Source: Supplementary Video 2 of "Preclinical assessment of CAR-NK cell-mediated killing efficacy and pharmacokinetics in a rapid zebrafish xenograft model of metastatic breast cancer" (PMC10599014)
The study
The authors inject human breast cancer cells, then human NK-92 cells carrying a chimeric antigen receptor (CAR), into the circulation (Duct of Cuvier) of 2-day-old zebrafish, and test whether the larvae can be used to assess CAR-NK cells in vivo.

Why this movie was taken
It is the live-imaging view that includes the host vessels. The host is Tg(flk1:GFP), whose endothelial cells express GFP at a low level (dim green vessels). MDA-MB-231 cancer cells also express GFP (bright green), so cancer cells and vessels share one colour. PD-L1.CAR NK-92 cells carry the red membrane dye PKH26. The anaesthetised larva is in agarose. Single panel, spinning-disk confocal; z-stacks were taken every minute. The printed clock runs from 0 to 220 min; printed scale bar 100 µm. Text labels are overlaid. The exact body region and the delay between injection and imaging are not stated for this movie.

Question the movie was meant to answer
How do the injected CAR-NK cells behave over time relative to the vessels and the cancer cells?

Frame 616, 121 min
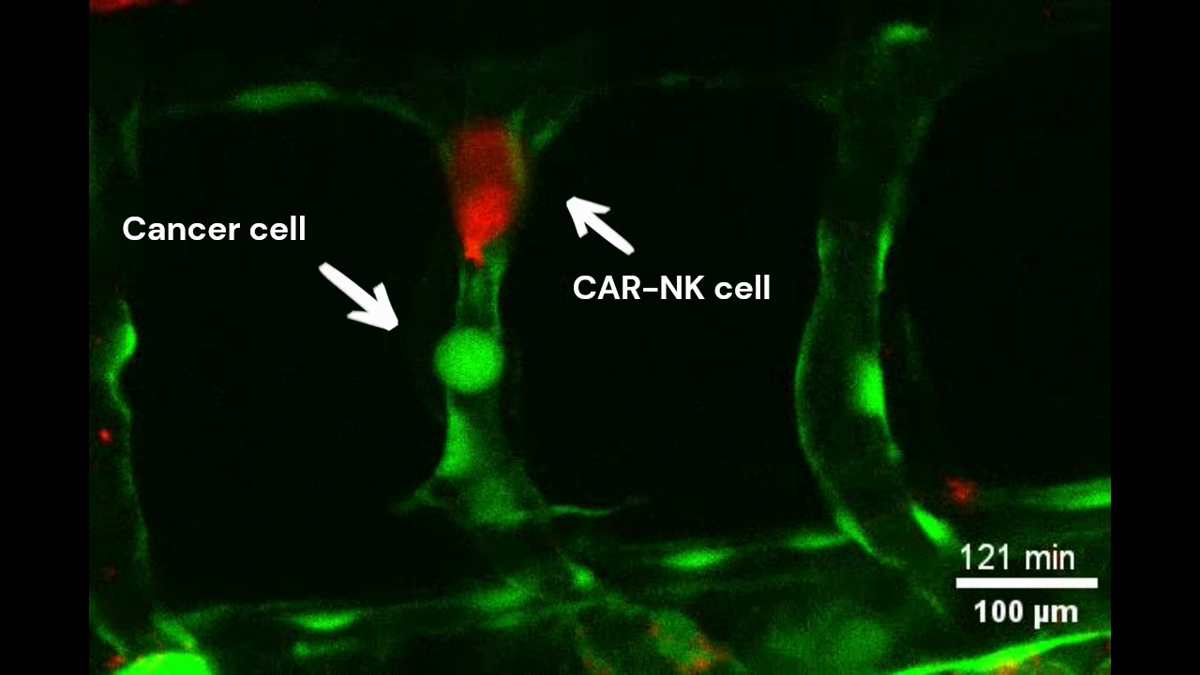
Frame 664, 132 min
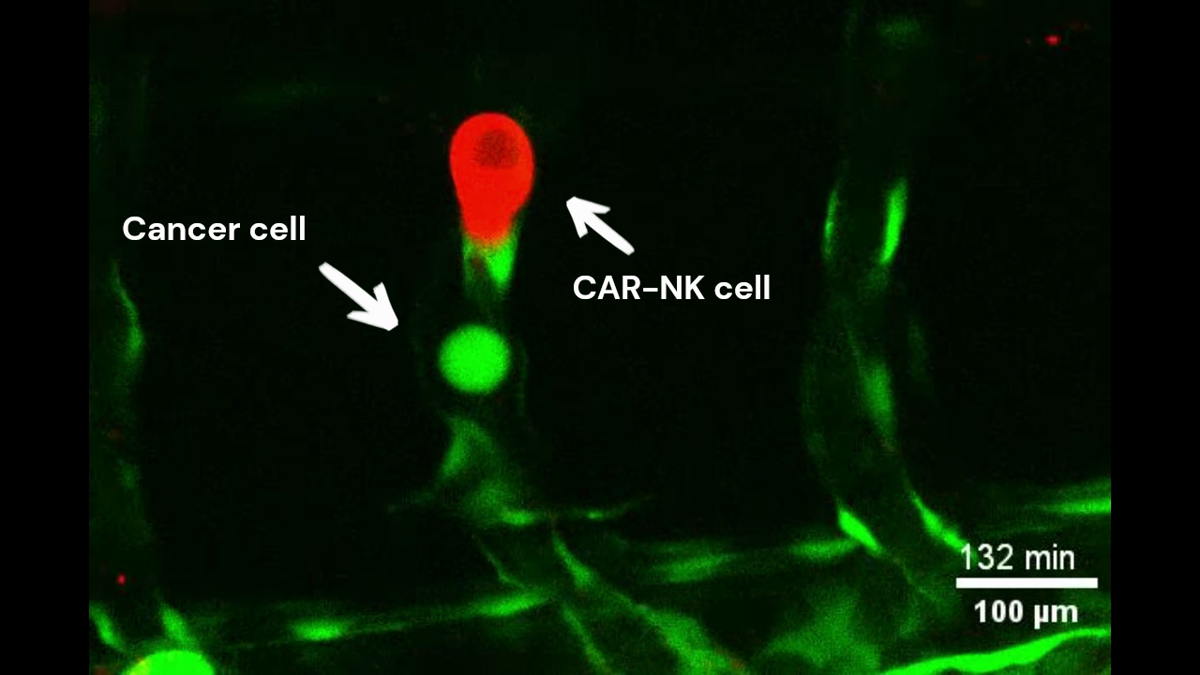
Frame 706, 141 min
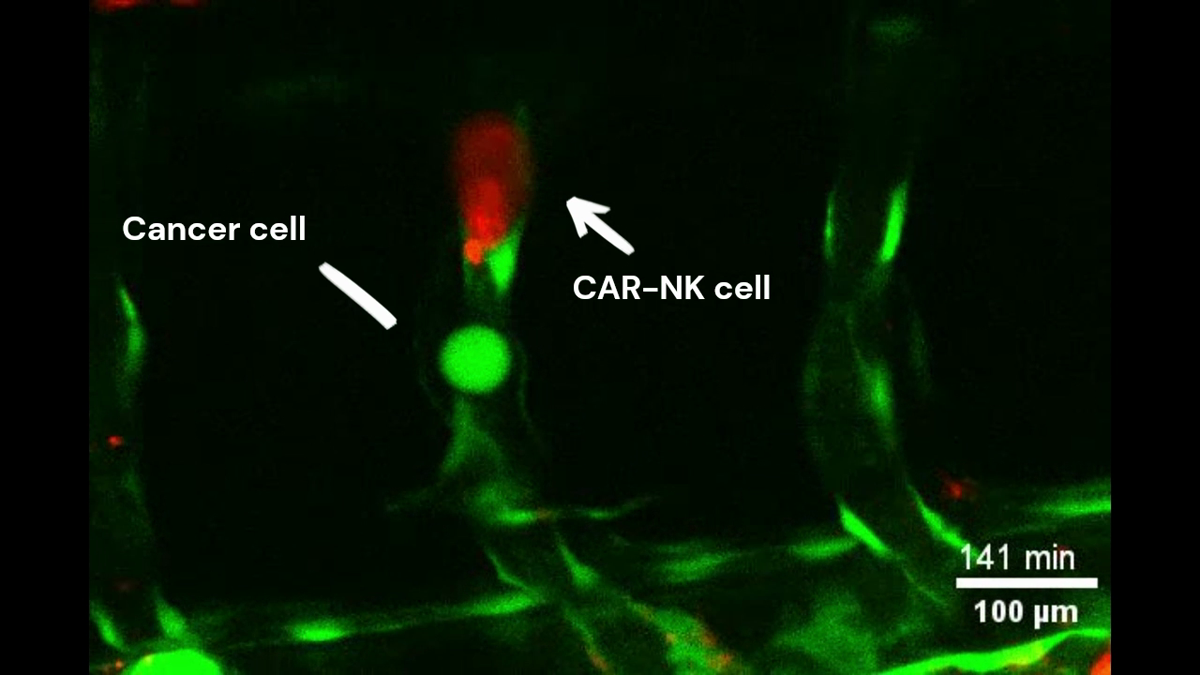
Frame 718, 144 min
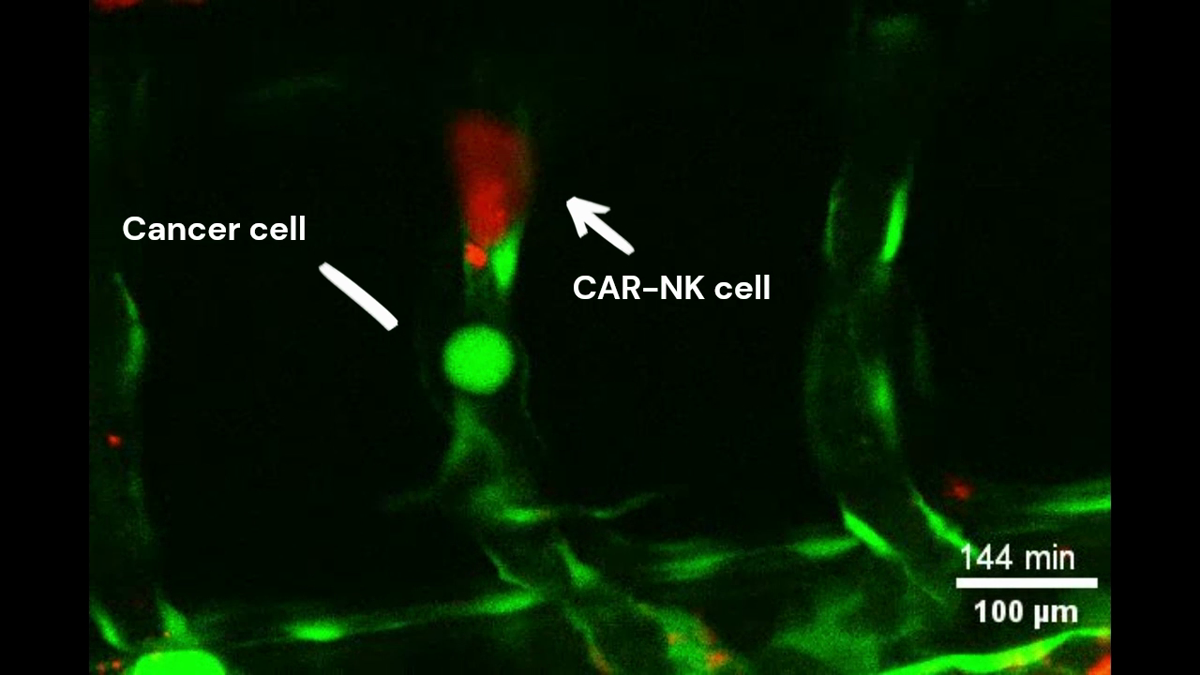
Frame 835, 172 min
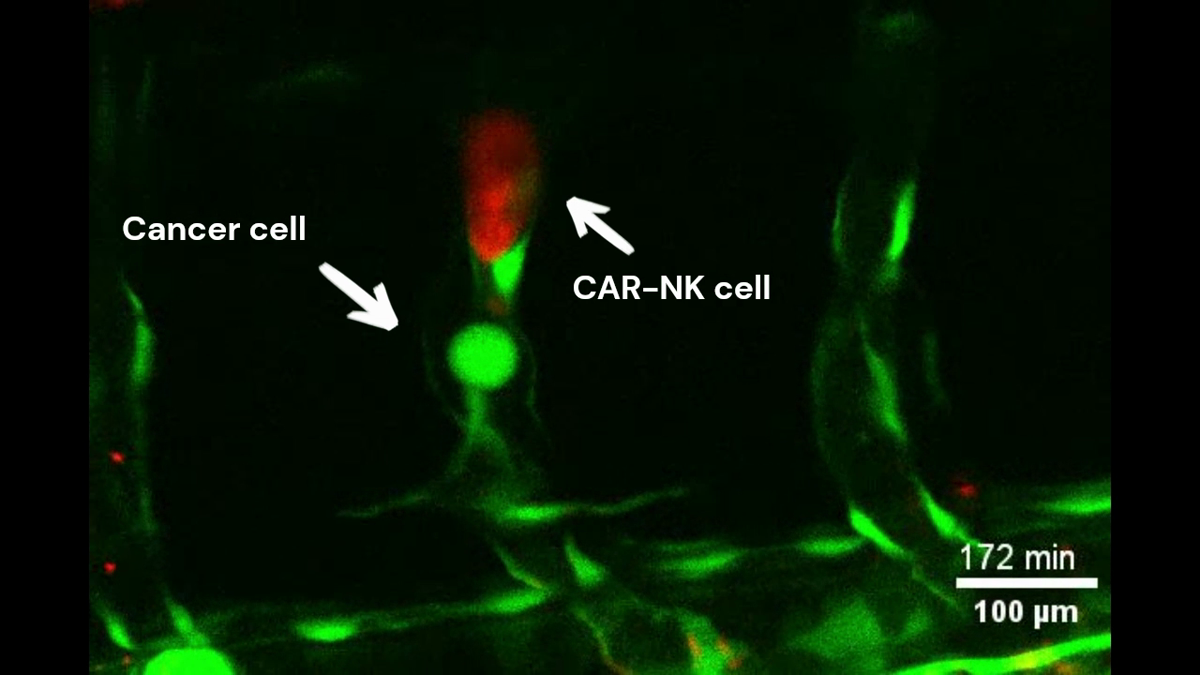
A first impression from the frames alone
A GFP strand builds up below the arrested cancer cell until it meets the cell's ventral pole. Seen: at about 113 min an oblique GFP band lies below the round cancer cell with a gap. By 126 to 144 min it is an inverted Y closer to the cell. From about 157 to 172 min a narrow stalk reaches the ventral pole and stays to 219 min. The notes do not describe this. Inference: endothelium may be remodelling or partly collapsing downstream of the plug, or an endothelial process may be climbing toward the arrested cell. It could also be a tether from the cancer cell. Endothelial remodelling around arrested tumour cells is known from other zebrafish work. The PKH26 fragment still passes beside the stalk at 214 to 219 min, so the lumen is not fully closed. A slow depth drift could contribute.

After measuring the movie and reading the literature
Vessel-wall cell gathers against arrested cancer cell
A green strand appears to grow up to a stuck cancer cell; when similar depths are compared the vessel wall there does change, but the timing seen in the movie is largely set by the depth shown.

This concerns one vessel, one cancer cell and one movie, and the original stacks are not available, so identical depths cannot be compared. Within that limit: is the wall below an arrested cancer cell changing, or only the view of it?

In the plane the movie usually shows, the reported sequence is real. Green signal just below the cell rises from 29±2 (frames 560-620) to 189±12 (960-1040) and the dark gap closes. The start was not empty, though: the strip read 66 in the first minutes, and an oblique band over a hazy green body was already present.

Depth accounts for much of the timing. The movie jumps to other planes for single minutes. At 121 min one such plane shows the band touching the cell while frames on either side show a gap; at 142 min the jump reads 192 against 77 and 65; at 173 min the opposite jump shows the 'early' band and gap between frames with the finished stalk. Both stages coexist at different depths, so the dated climb at 144-172 min is unreliable.

To ask whether anything remains, I chose planes by the look of the neighbouring empty vessel. On the left side of the strip, 3 of 3 early planes resembling the 121-min plane read 36-46 (about 66, 73 and 93 min); 4 of 4 later alternate planes read 88-251 (121, 142, 192 and 216 min). The empty vessel's wall did not brighten. Against this, frame 593 resembles 617 at r 0.93 but reads only 53, three of ten deviating late frames are low, and in the usual plane the right half rises too. A real change is therefore likely, not proven.

At 121 min the strand is widest on the left wall and tapers into the wall line and a lateral process, so a wall cell is likelier than a tether from the tumour cell (inference; both are green). Collapse is unlikely: walls enclose a dark funnel, and a red particle passes the strand at 214-219 min.

The paper prints the change in Figure 6 (73, 93 and 216 min) without remark. The nearest known result is endothelium protruding around and enwrapping arrested tumour cells in zebrafish (PMC8222393; also PMC4277486); vein endothelium also normally migrates upstream (PMC6294260). What is left as new is small: one-sided contact without wrapping, in one vessel. Cause is untested; a large cell leaving the vessel base near 107-109 min could itself release the wall. The original z-stacks, with a differently coloured cancer cell, would decide.

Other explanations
1. Depth drift alone, unchanged wall: about 15%. FOR: one-minute jumps reproduce both 'early' and 'late' pictures; r 0.93 does not guarantee equal signal (593 against 617). AGAINST: 3 of 3 early matched planes lack the strand and the control wall does not brighten.
2. Cytoplasmic tether from the cancer cell: about 10%. FOR: same colour; continuous at 142 min (darkest point 163). AGAINST: widest on the wall at 121 min, tapering into wall line and lateral process; cell stays round.
3. Lumen collapse or pruning: about 3%. AGAINST: two walls and a dark funnel in 2 of 2 late alternate planes (192 and 216 min); one red particle passes from the cell's edge down to the open part, 214-219 min.
Remaining 2%: other. 
Causes within the best explanation, not separated: early one-sided covering response to the cancer cell; ordinary dorsal movement of vein endothelium; wall relaxation after the large cell left.

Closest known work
Nearest: PMC8222393 (passages read): in zebrafish injected at 48 hpf, endothelium protrudes, migrates intravascularly and enwraps arrested tumour cells at 3-9 h. Same: wall change at an arrested cell over hours. Differs: no wrapping here; one-sided strand, one vessel. Left as new: only the one-sided contact at the ventral pole, n = 1, cause untested.
PMC4277486 (passages read): endothelial leaf covers HeLa emboli, mainly in the caudal artery. Differs: clusters, full covering, two colours.
PMC6294260 (passages read): vein endothelium in intersegmental vessels migrates upstream. Differs: no tumour cell.
PMC4401649 (passages read): pruning with lumen collapse. Differs: lumen open here.
PMC8205915 (passages read): venous sprouts; background to the lateral processes.
PMC8495265 (passages read): vessel remodelling around osteosarcoma clusters.

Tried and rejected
Lateral-process length: threshold measure stuck at 46-70 px while the eye sees longer processes; failed, not used. Vessel width by threshold: unstable. Round-cell radius as depth gauge: 31-33 px in the usual plane, saturated, too coarse. Upper and axial regions as depth controls: contaminated by NK-cell movement, the departing cell and failed registration. My first alternate-plane values at 73 and 93 min (50, 53) came from the right side of the strip; the left half reads 36 and 42. Lumen collapse rejected.

